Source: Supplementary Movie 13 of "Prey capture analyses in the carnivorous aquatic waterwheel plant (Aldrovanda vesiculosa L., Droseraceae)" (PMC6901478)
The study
The authors film encounters between underwater snap-traps of an Australian ecotype of Aldrovanda vesiculosa and a potential natural prey, the water flea Daphnia longicephala, with high-speed cameras in the laboratory. A trap has two lobes joined by a midrib, with infolded, toothed rims and touch-sensitive trigger hairs inside.

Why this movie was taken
It is one of 14 recorded prey capture attempts (number 13). A single open trap, cut from the seventh leaf whorl, is fixed with modelling clay in a small water-filled cuvette with about 3 animals per ml, at 24 °C. The animal's age is not known. The view is a single greyscale panel through a horizontal stereomicroscope, with no stain or fluorescent marker. Named parts of the animal are the head with compound eye, the paired second antennae (used for swimming) and the tail spine. Recorded at 1,000 frames per second, played at 20; no clock is printed. Scale bar 1 mm.

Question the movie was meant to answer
How do the water flea and the trap each move during the encounter, and what is the outcome?

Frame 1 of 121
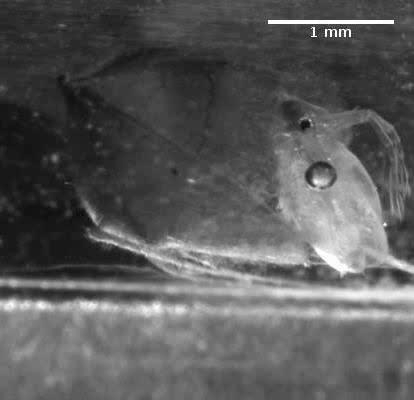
The system is a plant trap and its potential prey meeting under water. In Aldrovanda, other work shows that bending a trigger hair inside the trap sets off an action potential. Motor cells along the midrib then lose turgor, and stored elastic energy is released. The midrib bends, and this small bending is amplified into lobe closure within about 20 to 100 ms (PMC9330566). The infolded, toothed rims help retain prey while the trap later narrows, seals and digests. The water flea's counterpart is the stroke of its second antennae, which drives it in jerky hops. Filming at 1,000 frames per second tests whether the trap is triggered and whether it shuts before the animal leaves.

At present the trap is open and at rest. The dark projection at its far end is probably the protruding tip of the midrib. The thin, translucent lobe spreads from there to a free rim beside the Daphnia's tail. A few fine strands on the lobe reach the carapace edge; they could be trigger hairs or rim teeth. The Daphnia, over 1 mm long without its spine, lies at the trap's mouth with its eye-bearing head up, its ventral side toward the trap and its tail spine outside. The outer antenna is swept back with its setae trailing, probably late in a power stroke. The round body over the carapace is probably a gas bubble. Contact with a trigger hair cannot be judged from this frame.

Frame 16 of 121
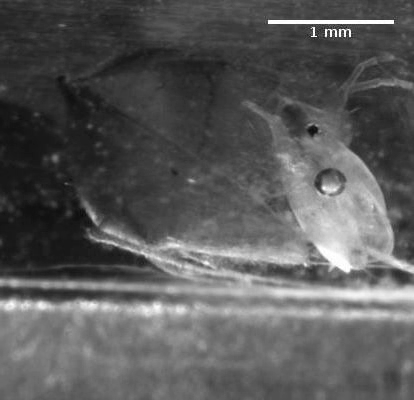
The Daphnia is resetting its swimming stroke while the trap stays at rest. In about 15 ms, if each movie frame is one recorded frame, the outer antenna unfolds from beside the carapace and swings headward, its two branches separating. This is a recovery stroke, and it supports the earlier reading that the antenna was late in a power stroke. The trap-side antenna does the same: it lies along the ventral carapace edge at first, lifts from about frames 6–9 with setae trailing, and ends as a slender process pointing from the head over the lobe.

The head slips back by a little under 0.1 mm and the body tilts slightly, while the tail end barely moves. Drag on the forward-moving antennae probably pushes the animal backward, since water viscosity still matters at this size. The round body travels with the animal, so it is attached or inside. A short process near the tail, probably a postabdominal claw or seta, shifts about 0.1 mm along the ventral edge toward the trap's rim.

The lobe does not move visibly. In the first frames short bristles of the animal lie beside the fine strands on the lobe, so a touch is possible but not resolved. Either no trigger hair has been bent enough, or the response is still latent.

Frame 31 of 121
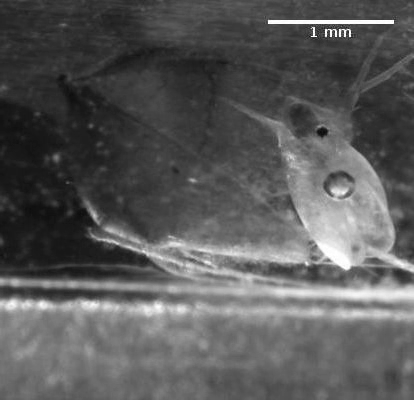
The Daphnia is finishing its recovery stroke and cocking both second antennae for the next power stroke. Early in the interval the two branches of the outer antenna still curve back at their tips, as drag would bend them. They then straighten and spread, and the antenna reaches farther headward. The trap-side antenna extends by roughly another 0.2 mm over the lobe in the same frames, partly toward the camera or the lobe.

The body keeps recoiling: the head drifts steadily away from the trap by about 0.07 mm while the tail end stays almost in place, so the animal pivots more upright. This fits continuing drag from the antennae, though the rim may also be steadying the tail. The short process at the tail end keeps swinging toward the trap, by about another 0.1 mm, and comes to point at the end of the lobe's rim. It is probably part of the postabdomen being flexed forward.

The lobe shows no closure. The animal now has three possible points of contact with the trap: the trap-side antenna over the lobe, the ventral edge beside the fine strands, and this tail process near the rim. None can be shown to bend a hair in this side view, and a signal already on its way would not yet show.

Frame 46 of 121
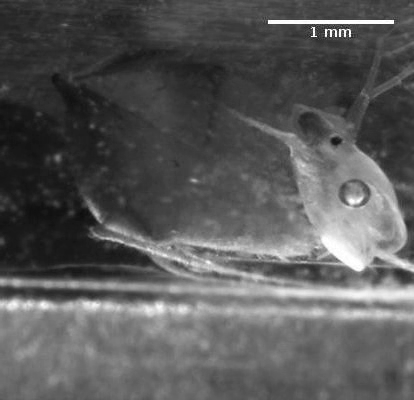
The trap has begun to close, so a trigger signal must already have fired. Until about frame 38 the lobe is still. From about frames 39–41 the rim beside the animal's tail lifts, and the midrib's protruding tip swings backward, away from the lobes, by about 0.05 mm. This is how the tip moves when another trap of this study shuts, so it is a direct sign of the midrib bending. The crease running from the tip across the lobe fades as the lobe surface tilts. Turgor loss in the motor cells would start such bending. The stimulus remains unseen: the trap-side antenna, the ventral edge or the tail process could have bent a hair, and the signal may predate this interval.

The Daphnia's motion changes within a frame or two of the trap's. Its earlier slow pivot becomes a shift of the whole body, with the tail end moving nearly 0.1 mm away from the trap. Both antennae remain raised, so this is not yet a power stroke. The simultaneous start suggests that the moving rim, or water displaced by the lobes, is pushing it outward.

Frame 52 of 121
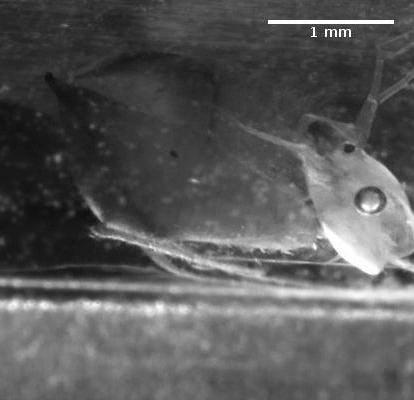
The trap is now clearly closing as its midrib goes on bending. Within about 6 ms the lobe's toothed rim lifts further near the Daphnia's tail, and the midrib tip swings backward by roughly another 0.05 mm. A dark spot on the lobe sharpens and shifts by about 0.08 mm, as expected if the lobe surface is rotating rather than the trap drifting as a whole. The movement is steady, without a sudden snap. This fits other work, in which the Aldrovanda lobes are carried by the midrib and do not invert their curvature (PMC4902084).

The Daphnia is being carried out of the trap faster than before. Head and tail move away together, by about 0.12–0.15 mm, or roughly 20 mm/s. Its antennae stay raised, and the head slips slightly tailward, whereas a power stroke should drive the body headward. Rim contact or water squeezed from between the lobes probably pushes it; the frames cannot separate the two. The trap-side antenna's tip stays nearly in place as the body recedes, perhaps trailing by drag or touching the lobe.

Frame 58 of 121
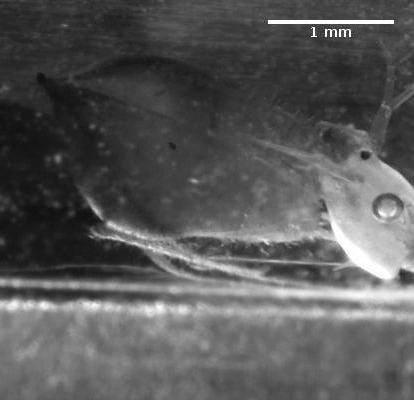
The trap keeps closing and the Daphnia keeps moving out of it. Over about 6 ms the toothed rim and the lobe's dark spot lift by roughly another 0.07 mm, while the midrib tip swings backward by about 0.05 mm. This nearly steady rate fits continued midrib bending driving the lobes, with water damping any snap.

The animal's head and body move outward by about 0.15 mm and its tail by about 0.11 mm, so it is pushed out and turned slightly. The head also slips tailward, which still argues for push by rim or water rather than swimming. The rim's teeth meet the body's outline, but this may be only overlap in projection.

The trap-side antenna now swings tailward relative to the head, its branches becoming distinct as its tip recedes with the body. This weakens the idea that the lobe held the tip. A power stroke may be starting, or outflow may be bending the antenna; the outer one remains raised.

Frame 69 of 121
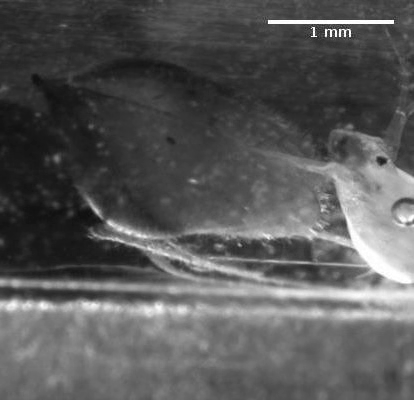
The trap is still closing but has slowed, while most of the Daphnia has slipped past its rim. Over about 11 ms the lobe's dark spot moves only about 0.04–0.05 mm and the midrib tip about 0.03 mm, less than in the shorter interval before. The midrib has now made most of its bend. Its stored elastic stress is probably running down, or resistance from water or the animal's appendage is rising.

The animal also slows: head and body recede by about 0.13–0.15 mm, roughly 12–14 mm/s. A gap opens between its ventral carapace edge and the toothed lobe margin, so that margin no longer appears to push the body there. Residual momentum and outflow probably carry it on, since the outer antenna remains raised without a power stroke.

The trap-side antenna's tip now stays over the lobe as its base recedes. Its branches draw together and it extends more nearly straight into the trap. This revives the idea that the tip is held, perhaps between the lobes, though drag could also make it trail.

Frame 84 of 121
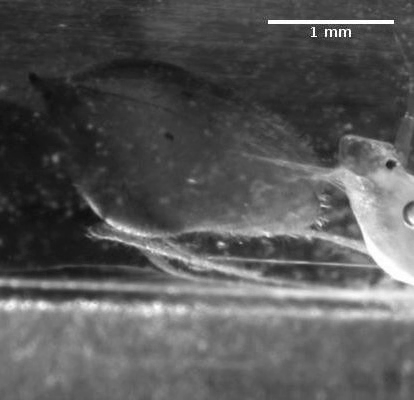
The trap's rapid closure is running out, and the Daphnia is now coasting outward rather than being driven out. Over about 15 ms the lobe's dark spot moves only about 0.03 mm and the midrib tip less than 0.02 mm, and the toothed margin nearest the animal scarcely shifts. The midrib has probably released most of its stored stress, while the lobe it carries still settles slightly. This view cannot show whether the rims meet.

The animal recedes by about 0.08–0.1 mm at a steady 5–6 mm/s, less than half its earlier speed. The gap between its ventral carapace and the teeth widens, so direct push by that margin is unlikely. Viscous drag is probably consuming its momentum.

The trap-side antenna still overlaps the lobe, but it swings slightly tailward and its branches separate again. That weakens firm clamping of the whole appendage; its tip could still be held, or trailing. The outer antenna stays raised and the head slips slightly tailward, so no effective power stroke is evident.

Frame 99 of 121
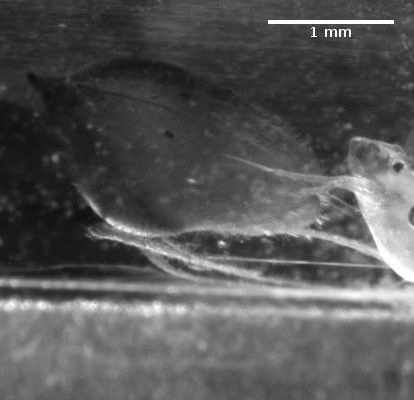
The trap's fast movement has essentially ended, while the Daphnia still slides outward with one antenna reaching over the lobe. In about 15 ms the lobe's dark spot moves less than 0.02 mm, and the midrib tip and toothed margin stay put. The midrib has probably spent its stored stress, or something now blocks it. Slower narrowing and sealing would not show on this timescale.

The animal recedes by about 0.06–0.09 mm, roughly 4–6 mm/s, hardly slower than before. That makes coasting alone less convincing; residual outflow or antennal effort may sustain it.

The trap-side antenna's stem arches away from the head and its branches part. One stays directed deep over the lobe while the other swings tailward to the teeth, with fine strands, probably setae, fanning toward the carapace. This could be an early power stroke with lagging tips, or tension on a held branch. Continued recession argues against firm capture, but the deep branch does not withdraw with the body, so partial snagging remains possible.

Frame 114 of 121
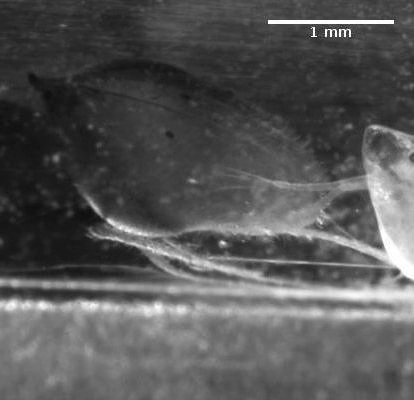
The Daphnia is now probably swimming: its trap-side antenna has started an effective power stroke. Over about 15 ms the stem swings tailward and loses its arch, both branches sweep the same way, and setae fan out from the deep branch's tip. In Daphnia generally, spread setae make the antenna a broader paddle. From about frame 104 the head, until now slipping tailward, moves headward by nearly 0.1 mm, increasingly fast, while also receding by about 0.1 mm. The head moves outward more than the ventral carapace lower down, so the animal turns as it leaves. The outer antenna can no longer be followed.

This supports antennal effort over coasting in the previous interval. The deep tip's tailward swing of about 0.1 mm argues against rigid clamping, but it still does not withdraw from over the lobe, so a loose snag remains possible.

The lobe scarcely moves, so the fast closure is over and no longer drives the animal.

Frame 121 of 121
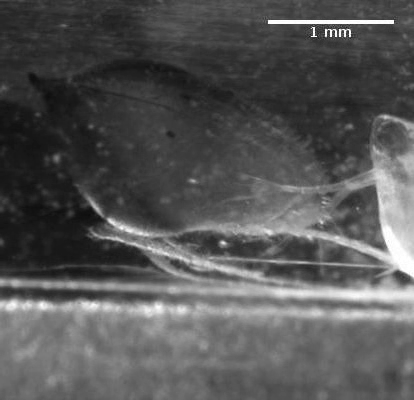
The Daphnia is swimming under its own power as the recording ends, with its trap-side antenna still in the power stroke. In about 7 ms the head moves headward by about 0.07–0.08 mm and outward by about 0.06 mm. The ventral carapace lower down recedes less, so the animal keeps turning away. The antennal branches sweep tailward while the base advances, as expected when spread setae push against water.

The deep branch's tip now withdraws by about 0.15 mm, farther than the body recedes. This weakens the earlier idea of a snag. From about frame 116, fine strands, probably setae of the other branch, appear beyond the toothed margin. They are sweeping either outside the near lobe or through a rim that is not yet sealed.

The lobe is essentially motionless, so the trap has spent its fast closure without enclosing the body. The antenna still overlaps the lobe and complete departure is not seen, but the animal's own stroke is now drawing it clear. The authors list this attempt as unsuccessful for the plant.

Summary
The trap stores elastic energy. Other work shows that bending a trigger hair fires an action potential, motor cells along the midrib lose turgor, and midrib bending swings the lobes shut (PMC9330566). Times assume one recorded frame per movie frame. For nearly 40 ms the trap rested while the Daphnia, at its mouth, raised both second antennae in a recovery stroke, swung a process at its tail end toward the rim, and recoiled slightly. At about 38–40 ms the lobe began to move and the midrib's tip began to swing backward, which shows the midrib bending. Most of the movement was over within about 25 ms; it then slowed and had almost stopped by about 85 ms.

The animal's body began to accelerate outward within a frame or two of the trap and reached roughly 20–25 mm/s at 45–57 ms, antennae still raised. Rim contact or displaced water probably pushed it. It slowed to about 5 mm/s as closure ran down. An effective power stroke, with its head moving headward, appeared only from about 103 ms. At 120 ms its body was outside, one antenna still overlapping the lobe.

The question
The movie answers most of it. The movements are clear: the animal raises its antennae (frames 1–31), the trap closes over roughly 45 ms (from frames 39–41 to about 84), the animal moves outward with it (frames 41–69), then swims (frames 104–121). The trap failed to enclose the body, and the authors list the attempt as unsuccessful for the plant. The escape is not shown to completion: the trap-side antenna still lies over or between the lobes at frame 121, although its deep tip is withdrawing, which argues against a firm hold. The trigger contact is never seen; the trap-side antenna, the ventral edge or the tail process could have made it. A single side view cannot show whether the rims met.

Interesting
1. Closure itself may expel prey at the trap's edge. The body starts, speeds up and slows with the lobe, before any power stroke. I am fairly confident of the timing, less of the cause. Closure was also slower here than in one successful capture of the same series (most movement in about 25 ms against about 15 ms), which may leave more time to slip out. Inert, neutrally buoyant beads and particle-tracked flow in artificially triggered traps would separate water push from rim contact.

2. The Daphnia makes no effective power stroke for about 60 ms after closure begins, so no flight response is seen. This need not be a delay: other work gives 3–5 antennal beats per second (PMC3966788), so a pause of this length fits an ordinary beat. The trap-side antenna may also be hindered. Confidence is moderate, because the outer antenna later leaves view. Comparing beat intervals in free animals with those during closure, at the same stroke phase, would test this.

3. The thin antenna slides while the lobe is already still, and setae appear beyond the toothed margin. The rims may be left ajar, or may let slender appendages slip after fast closure. Confidence is low because this could be overlap. Filming the rim end-on and pulling calibrated fibres from closed traps would test it.

